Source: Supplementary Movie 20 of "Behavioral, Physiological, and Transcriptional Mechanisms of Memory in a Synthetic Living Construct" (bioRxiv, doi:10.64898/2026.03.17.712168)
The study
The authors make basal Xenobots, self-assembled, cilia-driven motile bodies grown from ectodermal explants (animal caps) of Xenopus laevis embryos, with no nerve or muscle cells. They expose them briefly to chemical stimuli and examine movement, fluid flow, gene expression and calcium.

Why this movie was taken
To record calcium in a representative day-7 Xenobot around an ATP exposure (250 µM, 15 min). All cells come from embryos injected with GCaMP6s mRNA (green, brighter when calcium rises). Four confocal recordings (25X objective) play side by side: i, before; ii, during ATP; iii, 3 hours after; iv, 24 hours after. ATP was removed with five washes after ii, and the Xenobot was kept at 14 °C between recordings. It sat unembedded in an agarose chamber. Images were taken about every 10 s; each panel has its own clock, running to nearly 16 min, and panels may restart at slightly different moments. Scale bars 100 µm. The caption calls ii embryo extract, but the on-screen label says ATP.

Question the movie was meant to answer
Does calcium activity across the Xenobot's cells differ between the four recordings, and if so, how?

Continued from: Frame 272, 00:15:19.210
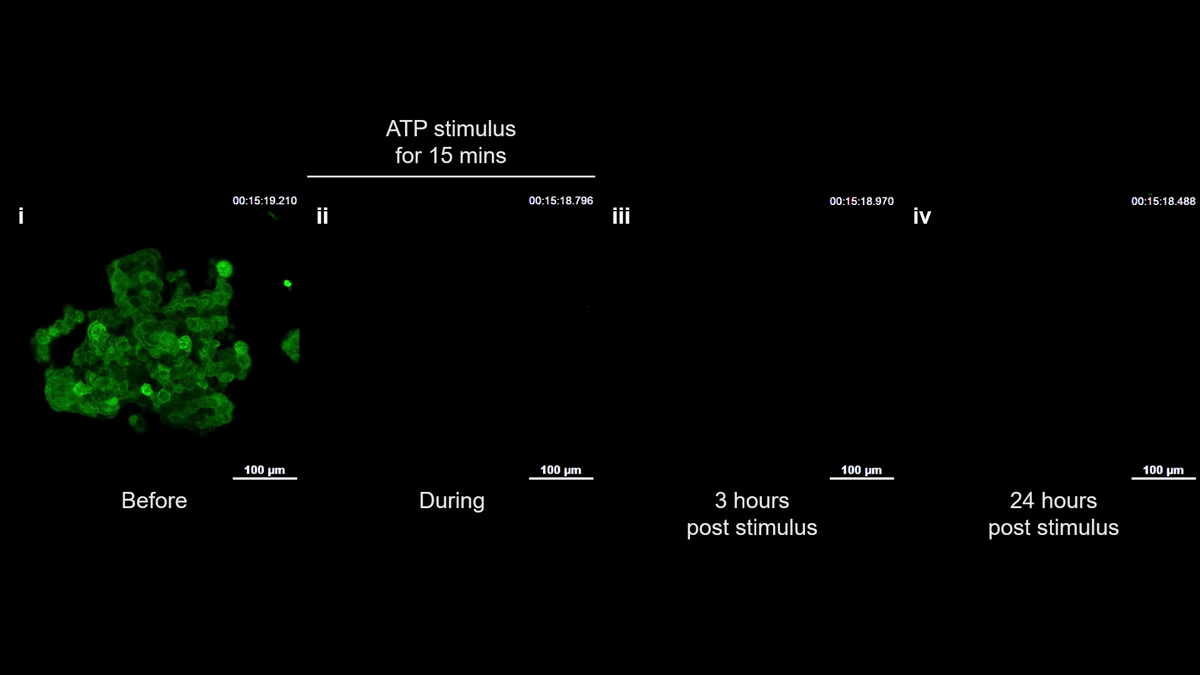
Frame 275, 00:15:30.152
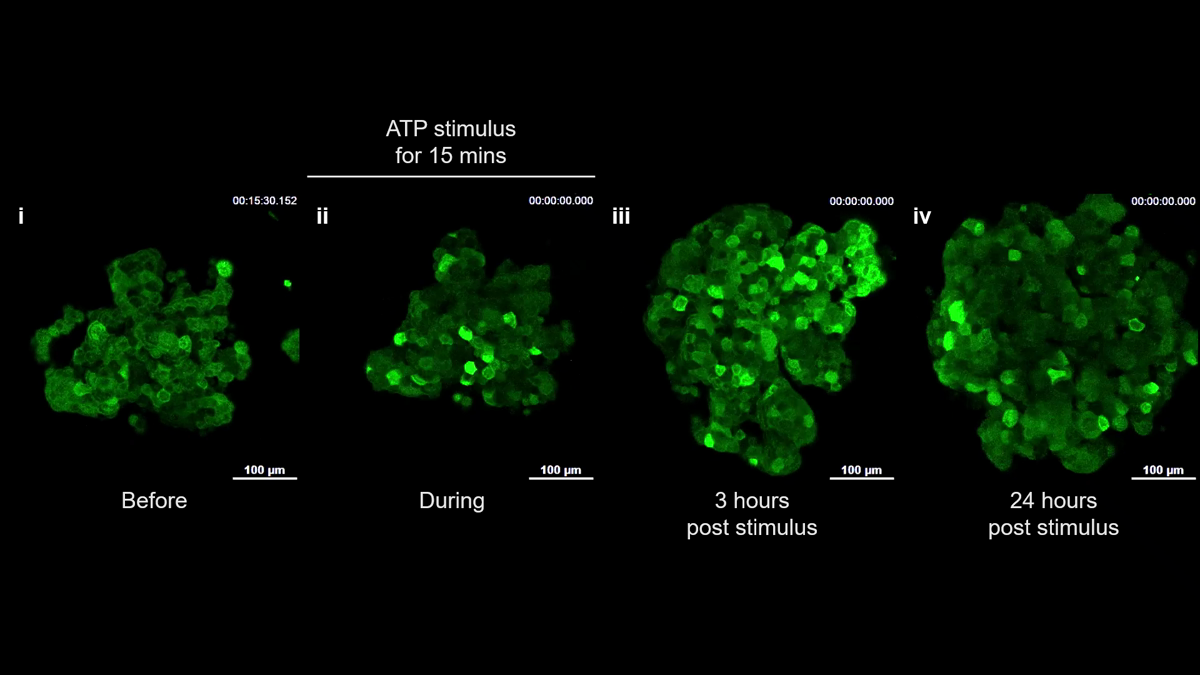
Before ATP, calcium in the unstimulated Xenobot stays locally controlled. The lower-central cell that brightened by 15:19 has dimmed again within 11 s, and the bright lower-flank cell keeps fading, while a further central cell, about 40 µm from the first, switches on. These look like brief spontaneous releases or entries, quickly cleared by pumps. In *Xenopus* embryos, similar stochastic calcium bursts occur mostly in developing multiciliated cells (PMC11942550), but cell types are not marked here.

The other three recordings have restarted at time zero, so their bright cells are the opening states again, not a recovery or a new ATP response. This also confirms that the blackout was not biological.

Seen beside the end of the baseline, the ATP recording opens with several cells already near saturation. Some may have responded before imaging began, but one of them lies where a lower-central cell fired spontaneously before ATP, so a bright cell at time zero need not be a response. The washed Xenobot also presents a broader section at 3 and 24 hours, probably from a different plane or orientation, or from body spreading. Part of its larger number of bright cells could therefore reflect more cells in view, although the 3-hour lobe is also densely bright.

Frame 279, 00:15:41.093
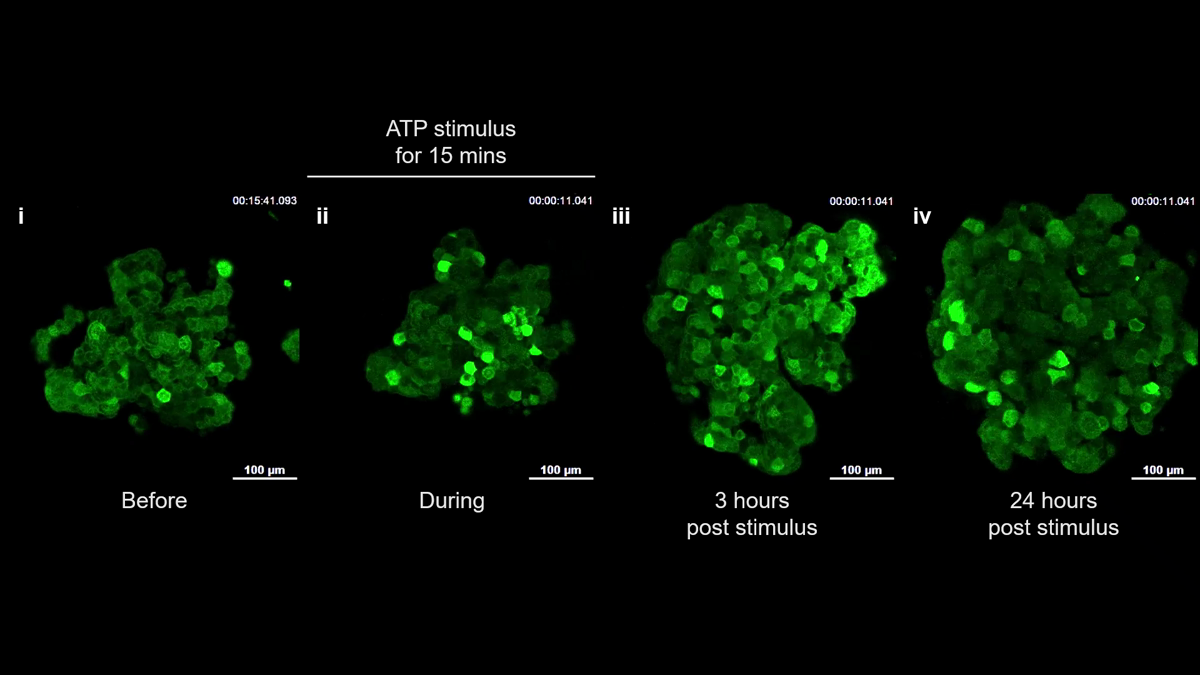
Before ATP, another lower-central cell in the Xenobot becomes bright within 11 s. It is not the cell that flared at 15:19 but its neighbour, about 25 µm away, which was also bright near 15:00. It therefore fired twice within about 40 s with its neighbour firing in between, so its calcium store or entry pathway recovered quickly. Firing can alternate between adjacent resting cells, perhaps by weak coupling or by chance, without starting a wave.

The other recordings are repeating their first 11 s, so these are not new responses. Seen again, the ATP opening involves several separate sites: several small cells light up around one already bright flank cell while an upper-lobe cell, a central cell and rounded cells below the body also brighten. Such near-simultaneous distant starts favour direct ATP action at scattered sensitive cells, with neighbour recruitment building the larger patches later, though small focus shifts could contribute.

At 3 hours several central cells dim; at 24 hours a central cell flares beside an already bright one.

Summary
A Xenobot is a sheet-like mass of embryonic ectoderm whose cells hold cytosolic calcium low with pumps and raise it through channels or ER release. Before ATP, scattered cells flare for seconds to tens of seconds; a few fire repeatedly and neighbours occasionally light up as pairs, but nothing spreads. ATP probably acts through P2 receptors: several separate sites are active within 11 s, and patches grow until two merge along one flank at 2:22. The response crosses the centre and enters the upper lobe, peaking around 3:06–3:17 with about 70% of the tissue in view active. From 3:28 it breaks into individually recovering cells, and by about 8:00 only a few per cent of the tissue is active at once, though cells keep firing to 15 min. In the washed Xenobot at 3 hours, cells all over the body rise and fall, and one lobe, bright from the start, becomes brighter at its outer edge after about 12:24. At 24 hours, scattered cells flare, one large lower cell fires repeatedly, and a flank patch stays bright. The restarted panels after 15:19 add no new responses.

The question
Yes, calcium activity differs between the four recordings, but the movie only partly answers whether ATP caused the later differences. The acute change is clear: brief local flares before ATP versus multicellular recruitment under it (compare the panels at 2:22 and 3:06). Counted as cell-sized rises per 10,000 µm² in five minutes, activity is about 6 before ATP, 25 in the last five minutes of ATP, 31–34 at 3 hours and 16–21 at 24 hours. What lasts is the frequency, at 3 hours both inside and outside the bright lobe. The coordination does not last: neighbours' signals are clearly correlated during ATP, but at 3 and 24 hours only as weakly as before. In the study's companion recording with embryo extract on the same schedule, rises fall below baseline at 3 hours, so washing and waiting alone need not raise activity. Still, that is another Xenobot and another stimulus. Here the section is broader after washing, and one body without a vehicle-washed control cannot exclude ageing, handling, focus or reporter level.

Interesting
The response grows from several foci, mostly about one cell per frame and no faster than about 4 µm/s. This suggests unevenly sensitive cells plus local relay; moderately sure of the patchiness, unsure of relay. Tissue strands that were out of plane when ATP began come into view at 2–3 min, so a focal shift, or the body itself moving, overlaps the peak. In *Xenopus* embryos the P2 blocker suramin weakens transfer of injury calcium waves between embryos but not the wave within the injured one (PMC10794468). Fast volumetric imaging with gap-junction blockers, suramin or apyrase would test relay here, alongside markers for multiciliated cells and ionocytes.

Broad recruitment fades within minutes, presumably with ATP still present, yet single cells keep firing, including one that apparently fired before ATP too. Receptors may desensitize, stores may partly empty, or surface enzymes may degrade ATP. Mouse bladder epithelial cells also respond less to repeated ATP when external calcium is present (PMC6834637). The fading is clear, its cause unknown. Fresh ATP, slowly hydrolysed ATPγS, and store measurements with thapsigargin would separate these.

At 3 hours, firing is frequent over the whole body and densest in one lobe, while the section is broader and, by 24 hours, rounder. The body could have become more excitable, or the plane could show more active cells; the lobe could be stressed or have inherited more reporter. Moderate confidence in the higher frequency, low confidence in a link to ATP or to reshaping. A ratiometric reference, viability dye, 3D tracking of the same cells and vehicle-washed controls would test it.

